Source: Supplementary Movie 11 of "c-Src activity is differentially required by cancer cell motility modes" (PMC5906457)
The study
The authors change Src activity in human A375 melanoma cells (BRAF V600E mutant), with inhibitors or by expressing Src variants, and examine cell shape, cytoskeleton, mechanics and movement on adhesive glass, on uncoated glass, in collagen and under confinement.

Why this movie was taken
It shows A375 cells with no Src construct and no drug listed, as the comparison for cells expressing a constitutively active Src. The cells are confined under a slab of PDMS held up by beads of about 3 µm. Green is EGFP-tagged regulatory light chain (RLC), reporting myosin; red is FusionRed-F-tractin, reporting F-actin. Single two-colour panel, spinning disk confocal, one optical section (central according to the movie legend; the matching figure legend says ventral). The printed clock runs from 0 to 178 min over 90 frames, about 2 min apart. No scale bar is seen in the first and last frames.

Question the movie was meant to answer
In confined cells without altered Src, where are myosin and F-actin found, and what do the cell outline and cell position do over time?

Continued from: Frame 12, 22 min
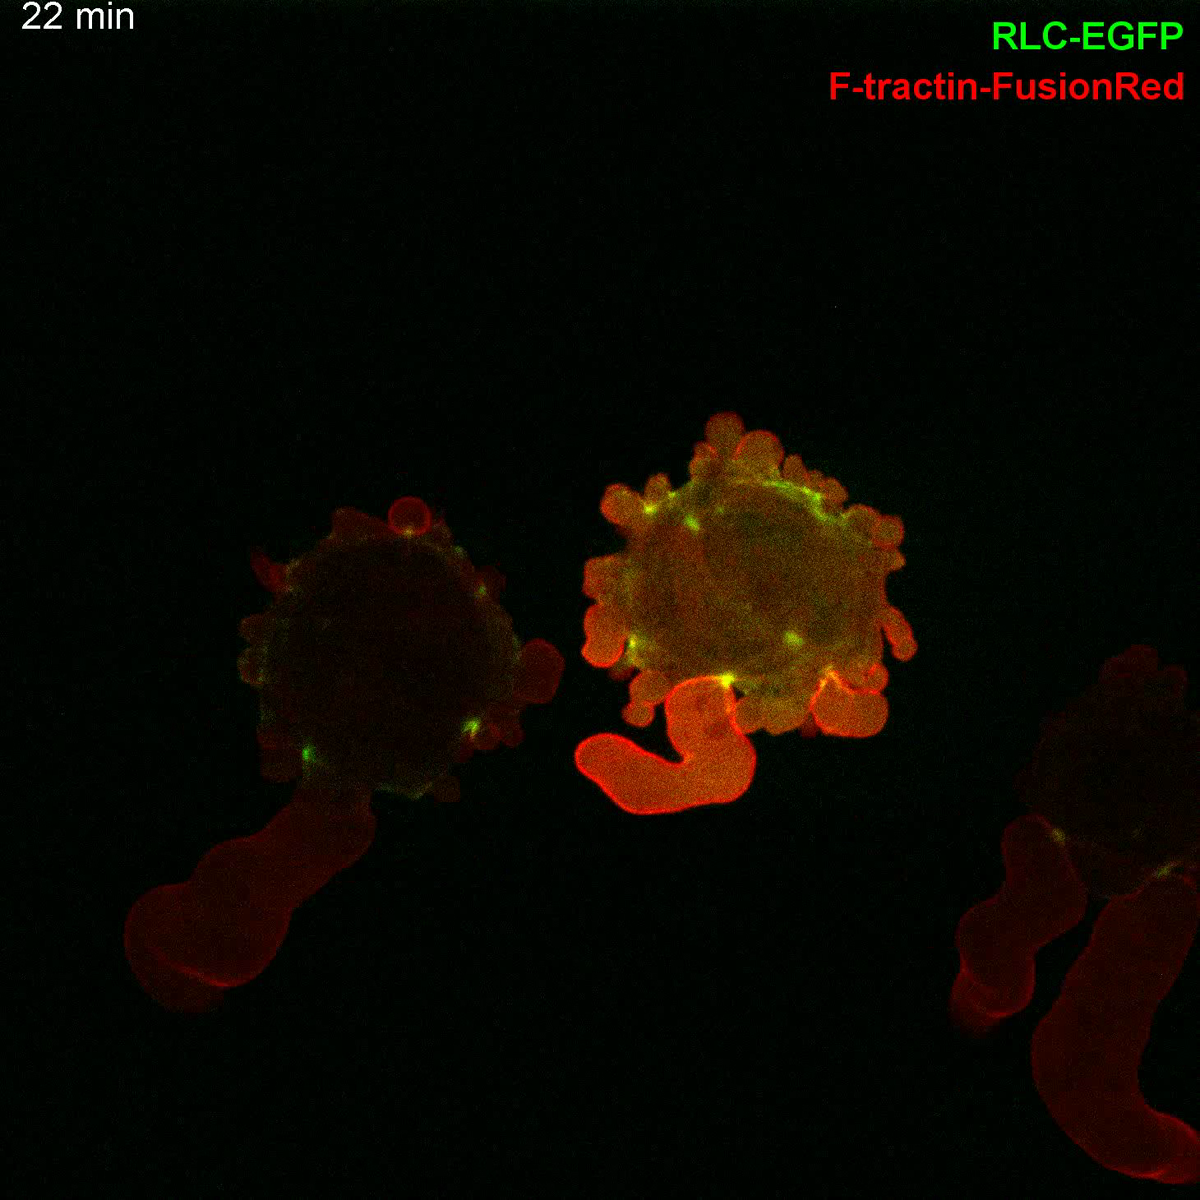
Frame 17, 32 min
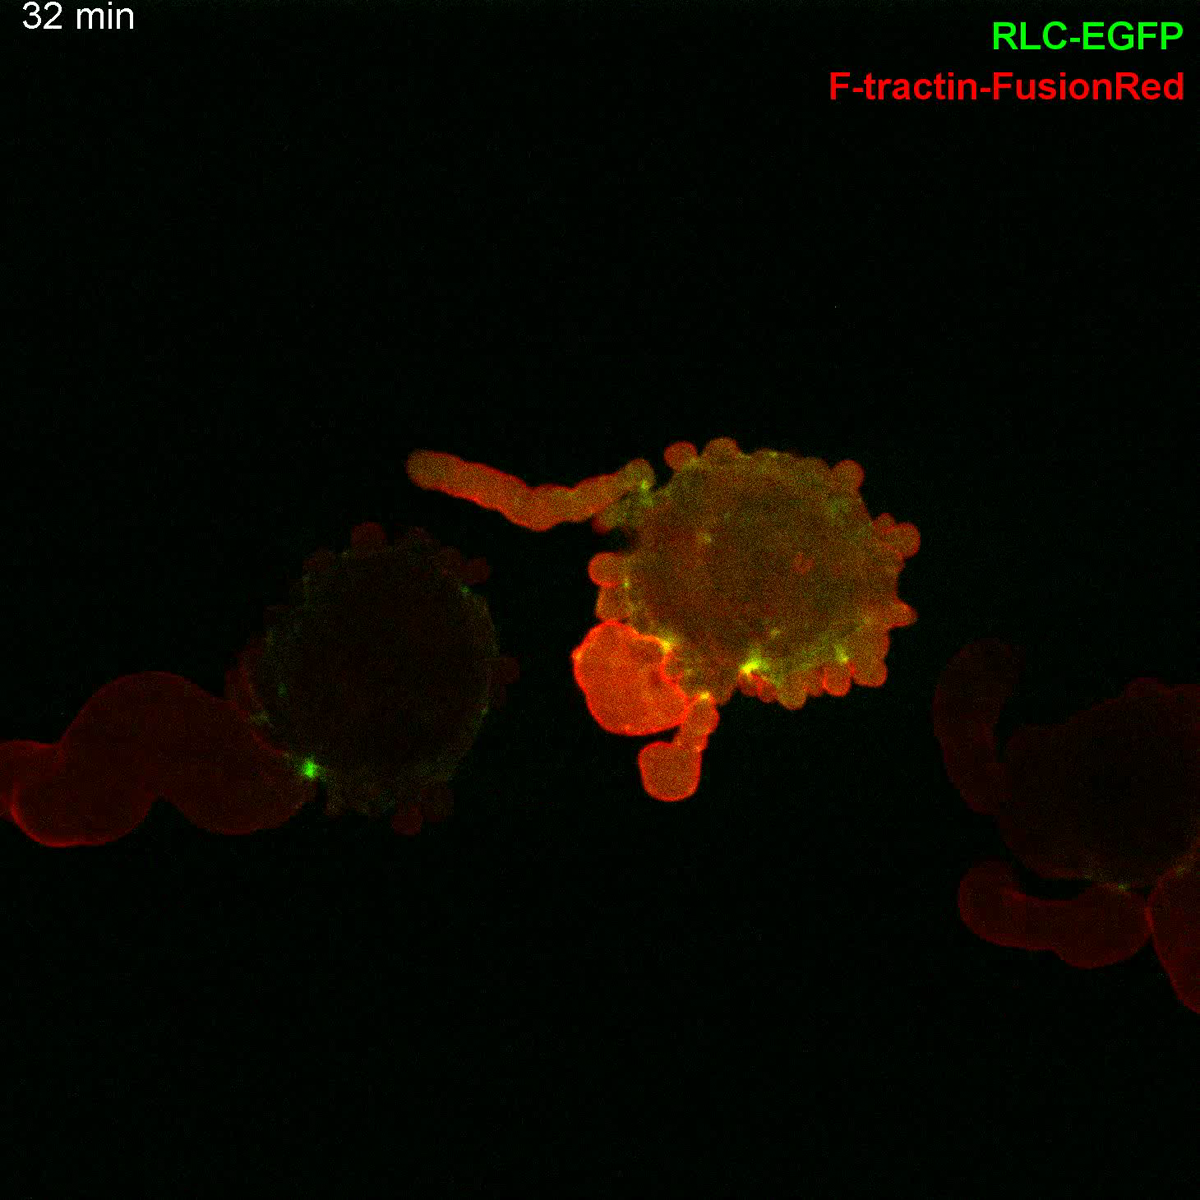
The central cell runs through another full bleb cycle in place, while the left cell keeps one main pressure outlet. The central cell's bleb facing the left neighbour straightens, shrinks over several minutes and is a stub by 30 min, leaving an RLC focus where its neck was. Meanwhile a long, narrow bleb emerges beside another RLC focus by 26 min. It then folds, broadens and becomes crumpled with strong F-tractin, as expected if rebuilt cortex contracts. By 32 min a thin bleb has shot out on another flank: filling takes about 2 min or less, while emptying is slower, probably because cortex must reassemble first.

The left cell's bleb persists for 10 min, bending and changing direction as its neck stays beside a bright RLC focus. Its dim cap has a rim by 26 min and another cap forms by 28 min, supporting stepwise tip growth. Yet the body stays put, so persistence alone does not produce migration; traction or organised cortical flow may be lacking.

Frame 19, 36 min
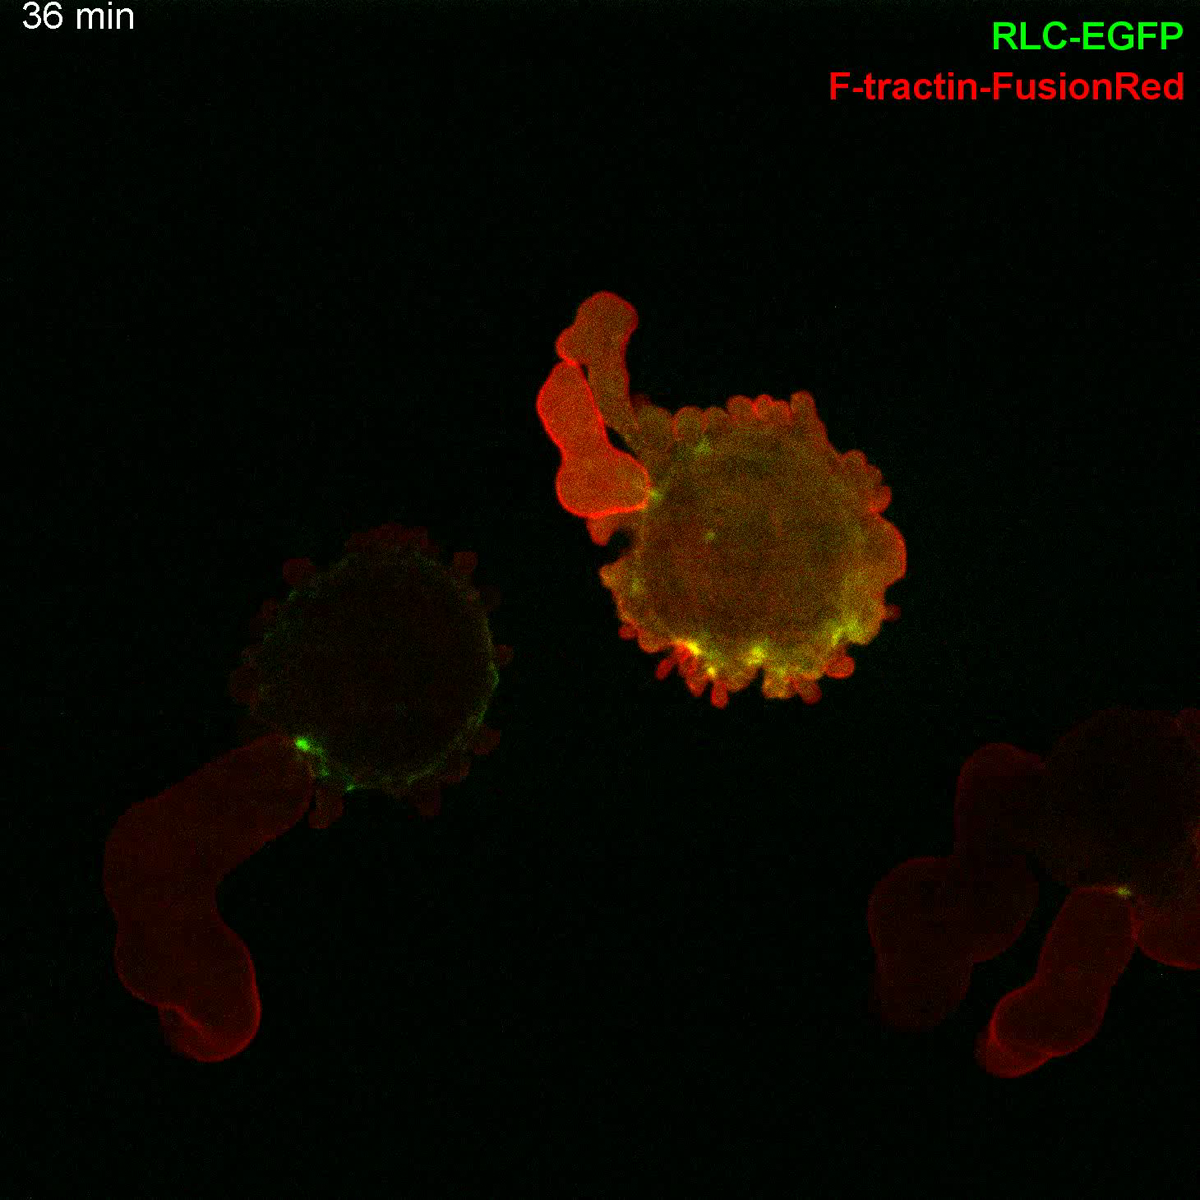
The central cell finishes emptying its crumpled bleb and the stalked knob beside it, and refills on the opposite flank. Both collapse to small lobes by 34 min, so I should refine the earlier timing: the slow part is the lead-up, and a bleb with a dense cortex can empty within 2 min. RLC foci and short F-tractin-rich remnants mark the collapsed flank.

The thin bleb bends, shortens and thickens while its F-tractin rim strengthens and RLC remains at its neck. Beside it, a new bleb with a fainter rim extends by 36 min, probably filled partly by the displaced cytoplasm. Myosin-rich margin and large blebs now lie on roughly opposite sides, a transient polarity that barely shifts the body.

The left cell's long bleb swings around its RLC-marked neck while the body stays put, suggesting the bleb grips the surfaces poorly and supporting weak traction. The edge cell's blebs also reorient and lengthen, one with an F-tractin line behind its tip cap, again fitting stepwise growth.

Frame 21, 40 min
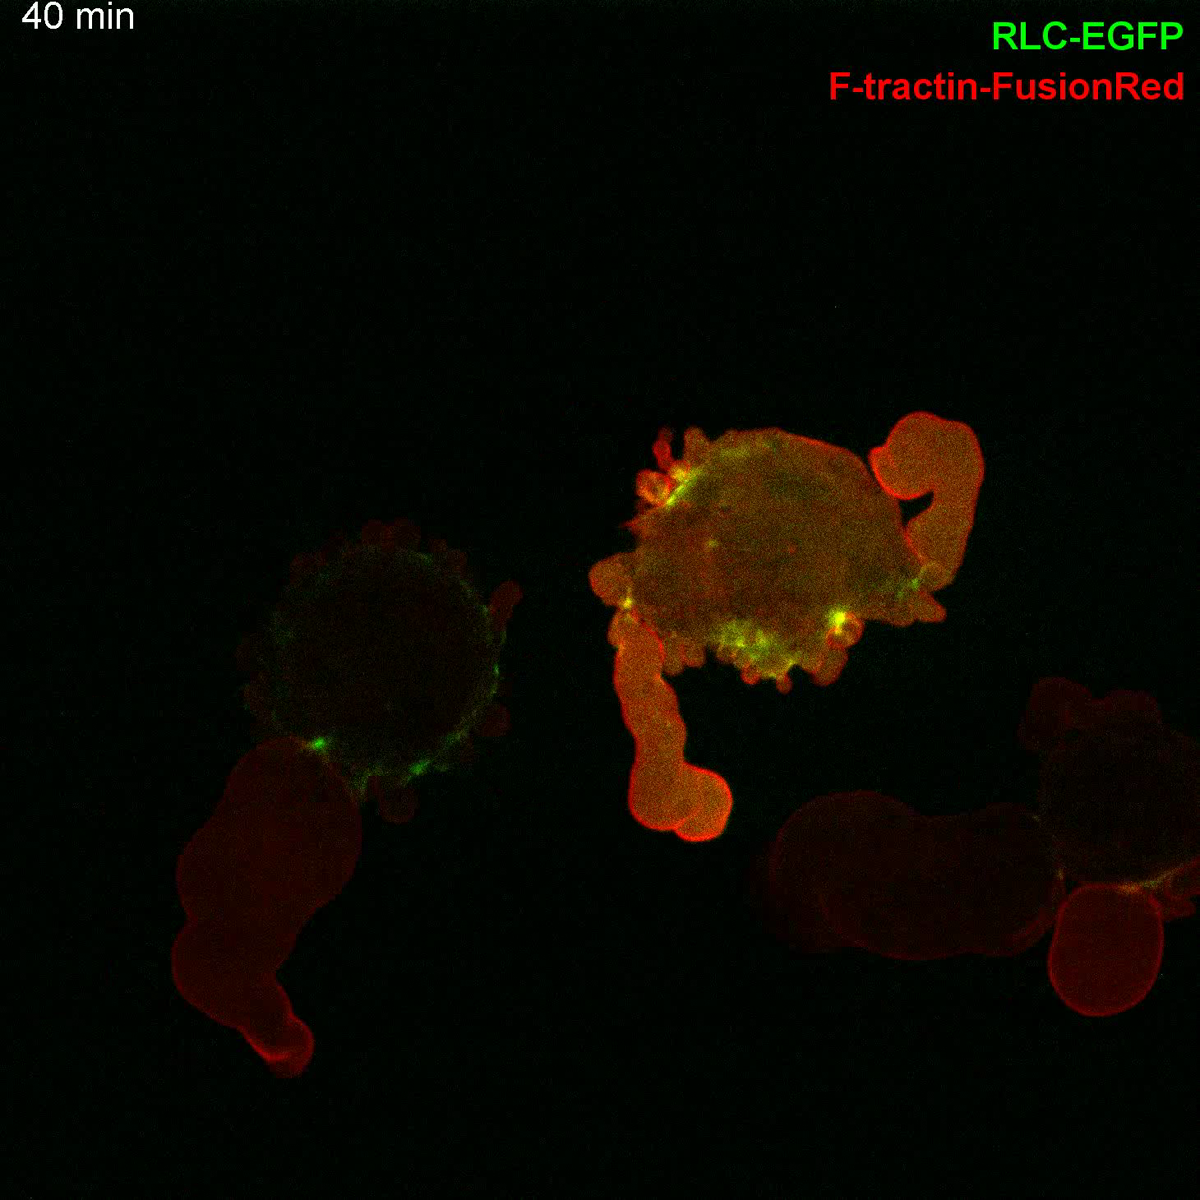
The central cell discards its brief polarity: it empties both blebs on one flank and sends cytoplasm out through several outlets elsewhere. By 38 min the old pair has shrunk to F-tractin-rich lobes, while a long bleb with a weak rim already fills the opposite flank and two others have appeared. By 40 min the pair is reduced to remnants beside an RLC arc, as expected if myosin contracts rebuilt cortex.

One new bleb, squat and RLC-necked, inflates and collapses within these 4 min, leaving an RLC focus. Bleb lifetime therefore varies more than my "slow lead-up" implied. The long bleb instead bends the other way and gains F-tractin, while a second one lengthens beside a small RLC focus on the flank facing the left cell. A persistent RLC patch lies between these outlets, where it may hold that margin in.

The left cell's bleb swings and broadens near its neck. The edge cell shortens one bleb to a round lobe as another swells, probably sharing the same cytoplasm. No body travels appreciably.

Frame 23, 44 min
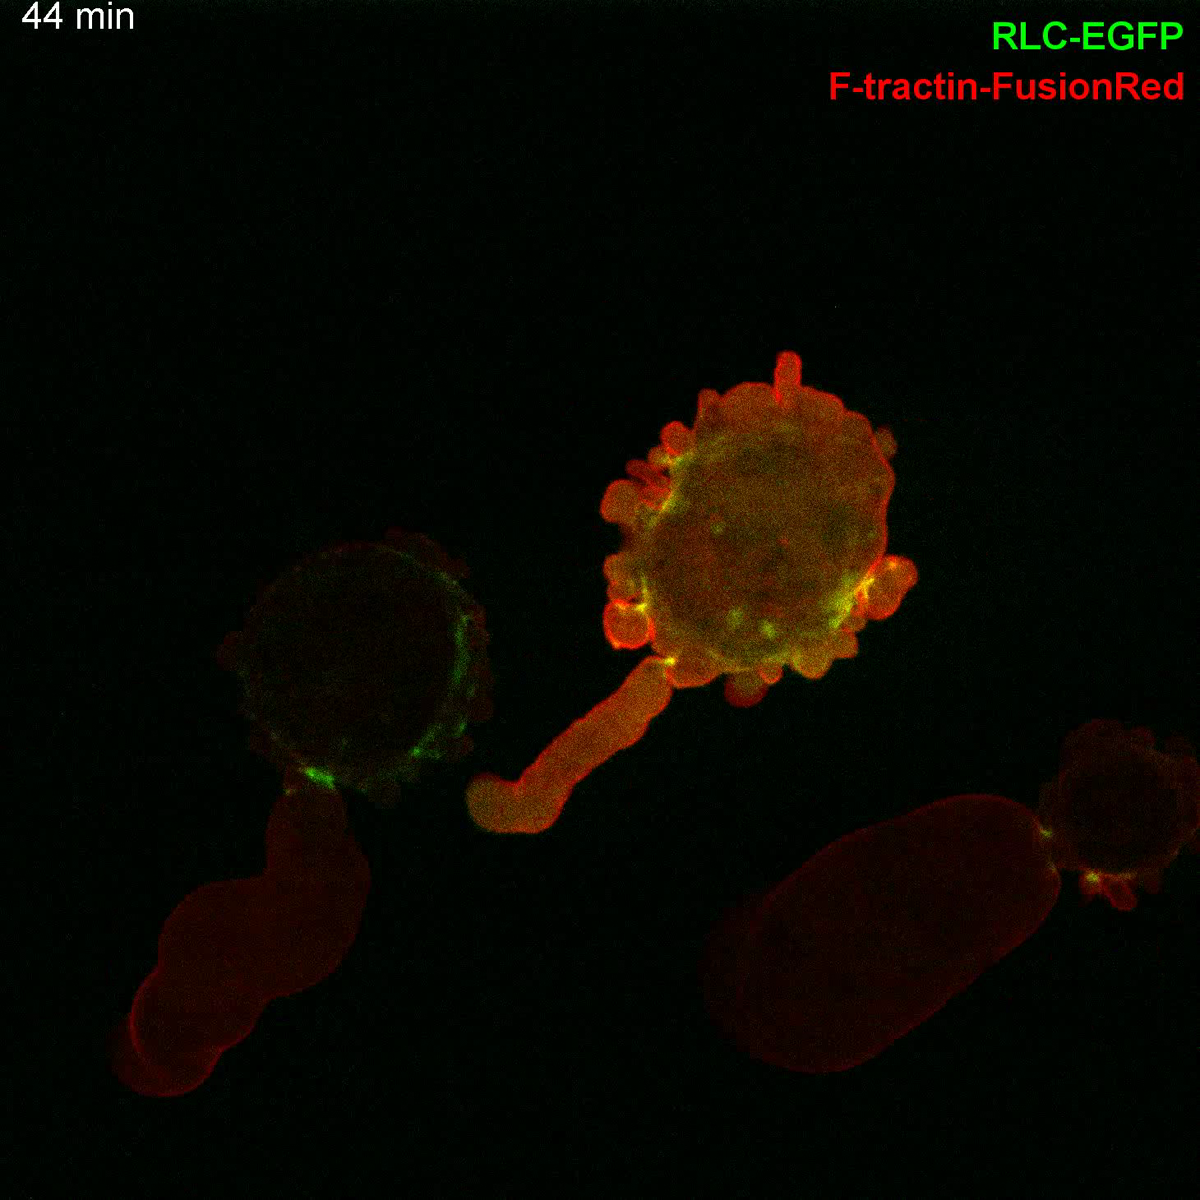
The central cell empties both of its long blebs at once and then channels pressure into a single new one. By 42 min each is a squat lobe with a stronger F-tractin rim and an F-tractin-rich base containing RLC, as expected if myosin contracts rebuilt cortex. Small blebs cover a margin that was smooth at 40 min and may vent some of the returning pressure. By 44 min the old blebs are small lobes, and a long, thin bleb has opened from a separate, RLC-marked neck, with a fainter rim at its tip. Here most of the emptying precedes large-bleb inflation, supporting fluid transfer.

The edge cell reorganises completely. It loses its round bleb to RLC-marked remnants while the other fills until, at 44 min, it covers roughly four times the area of the body. The body narrows by about a fifth as this happens, so body cytoplasm has been driven into one bleb behind an RLC-marked neck. This form, a small round body behind one huge bleb, is called a leader bleb in confined A375 cells (PMC4522647). Neither neighbour's body clearly follows its large bleb in these 4 min, so bleb size alone does not drive movement at once.

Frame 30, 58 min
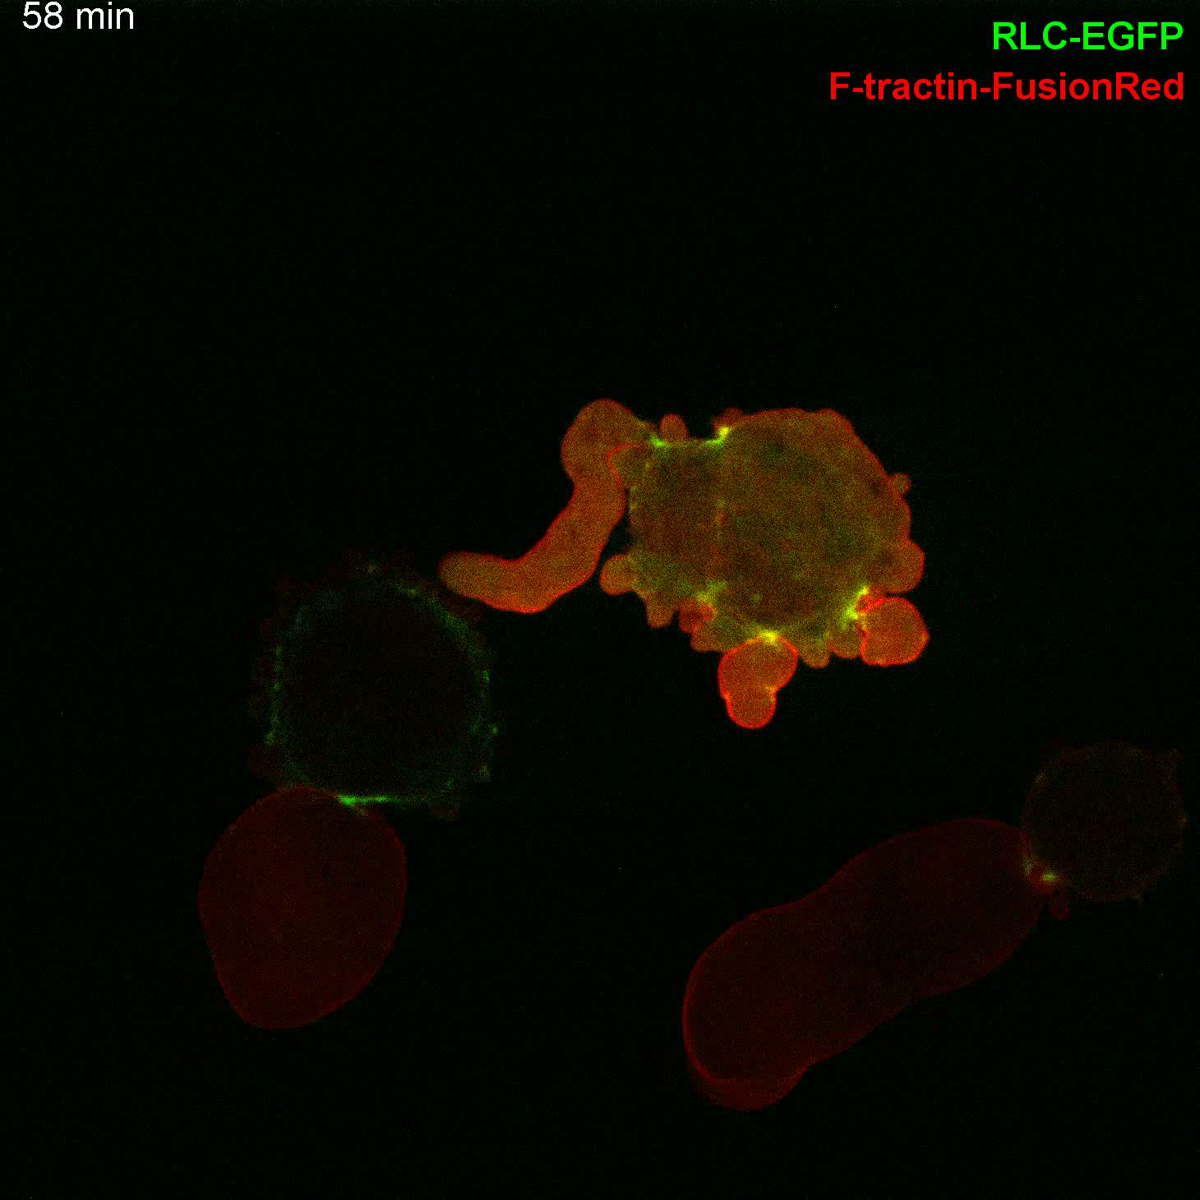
The central cell runs two more rounds of bleb turnover, while both neighbours hold their cytoplasm in one large bleb each. Its long bleb thickens by 46 min, becomes squat with a strong F-tractin rim and RLC at the neck by 48 min, and is a crumpled lobe by 52 min, when two outlets are open on opposite flanks. Both then shorten, and by 58 min another long bleb extends toward the left cell, beside an RLC-lined, flattened margin. This fits contraction of rebuilt cortex pushing fluid to other weak sites.

The left cell's bleb lengthens until 48 min, then broadens into a smooth oval without emptying, as RLC forms a band across its base. The edge cell's bleb lengthens behind a new tip cap. In both, RLC concentrates at the body and neck rather than the bleb rim, so their blebs probably persist because too little myosin contracts that cortex. The bodies shift only slightly, with no sustained travel.

